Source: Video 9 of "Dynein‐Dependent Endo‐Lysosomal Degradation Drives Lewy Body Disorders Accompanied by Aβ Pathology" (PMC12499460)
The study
The authors culture primary mouse hippocampal neurons with adult hippocampal slices, or medium from them, from wild-type or 5xFAD (Alzheimer's model, Aβ plaque-bearing) mice, and ask how this affects the handling of α-synuclein preformed fibrils (PFFs).

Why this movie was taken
It is the wild-type condition of a live-imaging set in microfluidic chambers, where neurites grow along narrow grooves; a matching movie uses 5xFAD slice medium. Neurons received wild-type slice conditioned medium (1:1 with fresh medium in the described setup), and fibrils were added to the axonal chamber. Two labels are merged in one panel: LysoTracker, marking acidic organelles such as lysosomes (presumably green), and human α-synuclein PFFs tagged with pHrodo Red, a dye dim at neutral pH and bright in acidic organelles (presumably red); yellow would be overlap. The colour assignment is inferred from the dye name. The horizontal band is presumably one groove; which end faces the cell bodies is not stated. There are 30 frames; frame interval and scale are not given.

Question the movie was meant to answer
How do lysosomes and fibril-containing puncta behave over time along axons in the wild-type condition, and do they overlap?

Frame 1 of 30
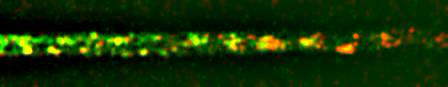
Axons from cultured hippocampal neurons run bundled through this groove, carrying acidic organelles along their microtubules. Axons are known to take up α-synuclein fibrils by endocytosis; the endosomes then acidify as they mature, and dynein usually hauls them toward the cell body, where degradative lysosomes are most abundant, while kinesins carry other lysosome-related organelles outward [PMC8932522]. LysoTracker reports the acidic compartments and pHrodo the fibrils, brightly only once they reach acid, so the experiment asks whether fibril cargo and lysosomes travel, stall or merge in wild-type slice medium.

The axons already hold internalised fibrils: pHrodo puncta line the bundle, and many coincide with LysoTracker, as expected if fibrils have reached late endosomes or lysosomes. The mix changes along the groove mainly because LysoTracker falls away. Acidic organelles are densely packed at one end and more than tenfold fainter in total toward the other, while pHrodo falls only about twofold and unevenly, so the sparser, clustered organelles there are pHrodo-rich in proportion rather than in amount. In other axons acidic endocytic organelles become more frequent toward the soma [PMC8932522], so the dense end is probably the somaward one, but the orientation is not given and uneven dye loading or focus could contribute. With several axons probably overlapping, coincidence cannot prove a shared organelle; puncta moving together would be stronger evidence, and one frame cannot show movement.

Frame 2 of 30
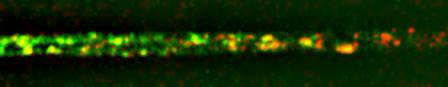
Most of the fibril-bearing organelles stay put over this interval, while the smaller puncta between them change. The larger clusters toward the pHrodo-rich end keep their places, and their two labels remain together from one frame to the next. That modestly favours fibrils held in shared acidic compartments over chance crossings, although stationary organelles in neighbouring axons would look the same.

One cluster does rearrange: what was a nearly continuous mass now resolves into an upper punctum rich in LysoTracker and lower ones richer in pHrodo, with less pHrodo signal between them. It is therefore probably several organelles crowded together, some shifting apart or one moving away, rather than a single large lysosome. The axons' pHrodo signal as a whole does not fall, so bleaching is an unlikely cause; a slight focus change could thin the signal, and a single step cannot show fission or loss of acidity. No punctum can be followed on a clear long run, so transport direction remains unresolved.

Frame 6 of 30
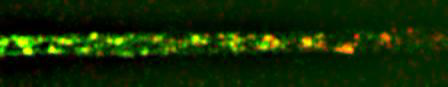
The axons seem to hold two behaviours at once: large acidic organelles that stay parked and small puncta that come and go around them. Several large double-labelled organelles keep their places across the interval, in both the LysoTracker-dense stretch and the pHrodo-rich clusters. Their persistent overlap fits fibrils retained in late endosomes or lysosomes that are docked or crowded, though fixed neighbours in adjacent axons remain possible.

Between two of these organelles, a small pHrodo-rich punctum brightens, fades and is gone by the end, leaving no traceable path. It may have been carried away faster than the sampling can follow, or left focus.

In one double-label cluster, the LysoTracker-rich part shifts from the upper to the lower side, consistent with separate organelles reshuffling, and a pHrodo-poor centre opens between its lobes. The next cluster becomes relatively richer in pHrodo because its pHrodo signal rises by about a fifth while LysoTracker falls only slightly. Lost acidity would dim both dyes, so a fibril-bearing neighbour settling into the cluster, or a small focus shift, is likelier. No net transport direction emerges.

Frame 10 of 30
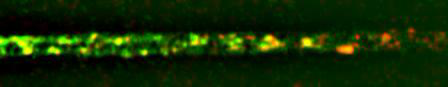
The axons still hold most of their large fibril-bearing organelles in place, and nothing here amounts to sustained transport. The bright double-labelled organelles in the LysoTracker-dense stretch, the clusters in mid-groove and the big pHrodo-rich organelle beyond them all keep their positions. Since both labels persist together, the fibrils in them probably remain in an acidic lumen, with no visible release or clearance.

A small pHrodo-rich punctum between two mid-groove clusters brightens, dims and brightens again with little displacement, suggesting a parked organelle jiggling or drifting through focus. The neighbouring cluster's LysoTracker-rich part gives way to more mixed signal, then returns. That reversibility weakens my earlier reading that such shifts mean organelles reshuffling; small movements between the two channel exposures, focus or compression could produce the same flicker. Fast carriers could still be slipping between samples.

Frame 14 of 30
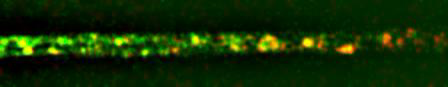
The axons keep most of their fibril-bearing acidic organelles parked. The bright double-labelled organelles in mid-groove and the large pHrodo-rich one beyond them hold position. With no run emerging even among these, docking or crowding remains the best reading, though fast carriers could be missed between frames. The largest mid-groove cluster keeps a label-poor centre throughout, about half as bright in pHrodo as its rim, while the outline of the rim shifts from frame to frame. Its several organelles are probably jostling around that gap, without clear fusing or splitting.

The pHrodo-rich end is less steady. Two small puncta sit beside the big organelle, one touching it and one a little apart. Both dim, and the separate one is nearly lost from its place, with no track yet showing whether it left, joined its neighbour or drifted out of focus.

In the LysoTracker-dense stretch, one double-labelled organelle gradually loses pHrodo relative to LysoTracker. Its lumen is probably still acidic, so a fibril-bearing neighbour may have separated from it; focus or compression could mimic this, and it is not evidence of fibril degradation.

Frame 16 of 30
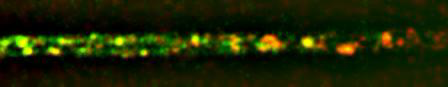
The axons still keep their main fibril-bearing organelles parked, but one small pHrodo-positive punctum now appears to have left its place. Of the two puncta beside the big pHrodo-rich organelle, the touching one brightens again where it was, so it was probably only dimmed. The separate one does not return to its old site; a similar punctum appears about one punctum width farther toward the pHrodo-rich end and stays there for both frames. A small fibril-bearing organelle has probably stepped along the axon, although it was too faint just before for a continuous track.

In the LysoTracker-dense stretch, a pHrodo-rich patch replaces a LysoTracker-rich spot for one frame, after which LysoTracker dominates there again. A fibril carrier could have passed through, or crowded organelles could have shifted in depth. A faint pHrodo spot slightly farther along afterward cannot be linked to it securely, so no direction follows.

The largest mid-groove cluster seems to lose its dark centre and gain pHrodo at the end, but the whole pHrodo image blurs and its background rises in that frame while LysoTracker stays sharp. That is a focus or exposure change, so it is not fibril arrival or further acidification.

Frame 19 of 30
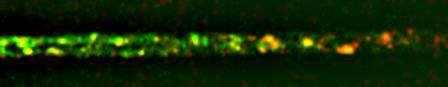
Two small fibril-bearing puncta now step along the axons at the pHrodo-rich end, while the large double-labelled organelles stay in place. The one that had left the side of the big pHrodo-rich organelle advances again, ending about two punctum widths from where it began. A second, beyond the next parked organelle, shifts by roughly its own width over successive frames. Both go toward the pHrodo-rich end, and weak LysoTracker has thinned at the sites they left, as expected if acidic organelles departed. The organelle parked between them does not move, so this is not the whole axon sliding. Short motor-driven steps are likely, though the puncta are faint and the first link crosses dim frames; whether this is outward or toward the soma is unknown. The pHrodo satellite still touching the big organelle stayed behind and is a different punctum.

In the LysoTracker-dense stretch, a double-labelled punctum edges a fraction of its width the other way, its two labels together. A pHrodo-rich patch there lasts one frame.

Where the dense stretch gives way to mid-groove, an organelle group loses about a third of its pHrodo while LysoTracker holds. A fibril carrier may have separated from it, or the group shifted in depth. The largest mid-groove cluster shows its label-poor centre clearly again.

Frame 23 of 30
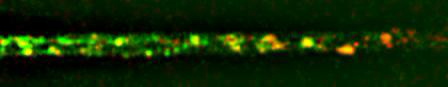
The axons now show their clearest organelle movement. A double-labelled punctum in the LysoTracker-dense stretch stays parked through the first half of the interval, then shifts by slightly more than its own width toward the pHrodo-rich end over the last two steps, reversing the small drift it had just made the other way. Midway through the shift its pHrodo signal trails and its LysoTracker signal leads, and the two then come back nearly together. If the channels are exposed one after the other, one moving organelle would look like this, so fibrils and acid lumen probably share it; two organelles briefly separating is the alternative. A short motor-driven step fits, and a reversal would fit opposing motors or a loose tether, but the move is too small to call sustained transport, and whether it heads toward or away from the soma is unknown.

LysoTracker-rich puncta appear farther along the same side of the bundle at the end, without a traceable origin. The large organelles remain parked, and the satellite touching the big pHrodo-rich one blends with it and reappears, as expected for close neighbours. The small pHrodo puncta that had stepped along the pHrodo-rich end make no further clear advance.

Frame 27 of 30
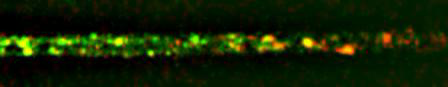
The organelle that moved in the LysoTracker-dense stretch has stopped again: this double-labelled punctum edges slightly farther toward the pHrodo-rich end in the first step, then holds its new position. This fits a short motor-driven step ending in a pause, though a tug by the cytoskeleton or a neighbour would look similar. Its pHrodo signal weakens midway and partly recovers while LysoTracker persists, so the fibrils were probably not lost.

Between the bright double-labelled organelle beyond mid-groove and the big pHrodo-rich one, a faint pHrodo signal sharpens into a short chain of spots, then becomes less distinct. Small fibril-bearing organelles may be lining up there; a tubule drawn from the larger organelle is possible but unproven.

Near the start of the groove, pHrodo shifts from one side of a parked double-labelled pair to the other and back. Such reversibility favours jostling or flicker over cargo transfer. The large organelles remain parked, and faint pHrodo puncta persist near the places the two small steppers had reached, so most fibril cargo is retained rather than moved over the sampled interval.

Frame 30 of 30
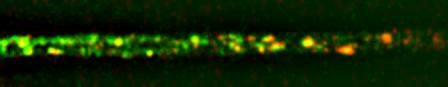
The axons end the recording with their main fibril-bearing organelles still parked and double-labelled: the bright one beyond mid-groove, the big pHrodo-rich one and the mid-groove clusters all hold position. No punctum makes a further run; the organelle that moved in the dense stretch keeps its new place with both labels, and movement in these axons remains limited to a few short steps. The largest mid-groove cluster stays opened out, its centre about a third as bright in pHrodo as its rim, so its organelles have settled farther apart than they began.

The clearest change is in two neighbouring organelles in the LysoTracker-dense stretch. The lower one stays weak in pHrodo while keeping LysoTracker, then regains pHrodo strongly at the end. Just before, a pHrodo spot brightens at its upper neighbour, and it fades as the lower one brightens. Fibril cargo could have passed between them, but no path links the two and the upper spot had been nearly as bright at the start of the interval, so jostling or flicker is as likely. The upper organelle's LysoTracker signal, compact for one frame, spreads back into a streak.

Overall, the movie supports fibrils largely retained in acidic organelles; it shows neither their degradation nor net transport.

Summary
Axons take up fibrils by endocytosis, and the endosomes acidify as they mature. LysoTracker marks these acidic compartments, and pHrodo brightens on fibrils that reach them. In other work, dynein and kinesin move such organelles in opposite directions along microtubules [PMC8932522].

Fibrils were already inside acidic organelles at frame 1. Throughout, LysoTracker fell more than tenfold from one end of the groove to the other while pHrodo fell only about twofold, so organelles at the sparse end look pHrodo-rich. The main double-labelled organelles stayed in place to frame 30. The largest mid-groove cluster also stayed, but opened from a solid mass at frame 1 into a ring of organelles around a label-poor centre, which deepened by frames 20–30. Three small organelles moved, each ending nearer the pHrodo-rich end: two pHrodo puncta stepped by about one and two of their own widths around frames 14–19, and a double-labelled punctum in the dense stretch shifted by about one and a half widths in frames 20–24. None made a further clear run. Neither label's total signal fell, so fibril cargo was mostly retained over the sampled period, whose real duration is unknown.

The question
Mostly answered for overlap, partly for behaviour. About half to three-fifths of pHrodo puncta have a LysoTracker peak at the same spot, against a tenth to a fifth when one channel is offset along the groove, so overlap is well above chance. The best evidence for a shared organelle is the dense-stretch punctum: its two labels drift back and then step forward together. Overlap is incomplete, lowest at the sparse end, and crowded axons could create some false coincidence. Most organelles are parked, with local jostling and three short steps. Fibril puncta in human neurites likewise mostly stay still while a few small ones travel [PMC12009960]. Net direction relative to the soma, speed and degradation cannot be judged without interval, scale and orientation. The matching 5xFAD movie also shows mostly parked organelles and a similar label gradient; one groove of each cannot show an effect of the medium.

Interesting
1. The label mix differs along the groove throughout. Organelles at the sparse end may be less acidic or less mature, as in distal axons. The pattern is certain and also present in the 5xFAD movie; its cause is not, since uneven dye loading could contribute. Ratiometric pH imaging, LAMP1 and cathepsin labelling, and known soma orientation would test this.

2. The largest mid-groove cluster opens up while staying put. It may be several organelles held in an axonal swelling, spreading around an unlabelled core. Confidence is good for the opening, low for the site; slow focus drift could contribute, and its apparent closing at frame 16 is a blurred pHrodo image. Super-resolution or correlative electron microscopy, with microtubule labelling, would help.

3. A double-labelled organelle edges one way, then steps the other and stops, with LysoTracker leading and pHrodo trailing during the step. It may be a fibril-bearing lysosome under opposing motors, seen through sequential exposures. Confidence is high for movement, low for the mechanism. Faster simultaneous two-channel imaging, sparse axon labelling and dynein or kinesin inhibition would test it.

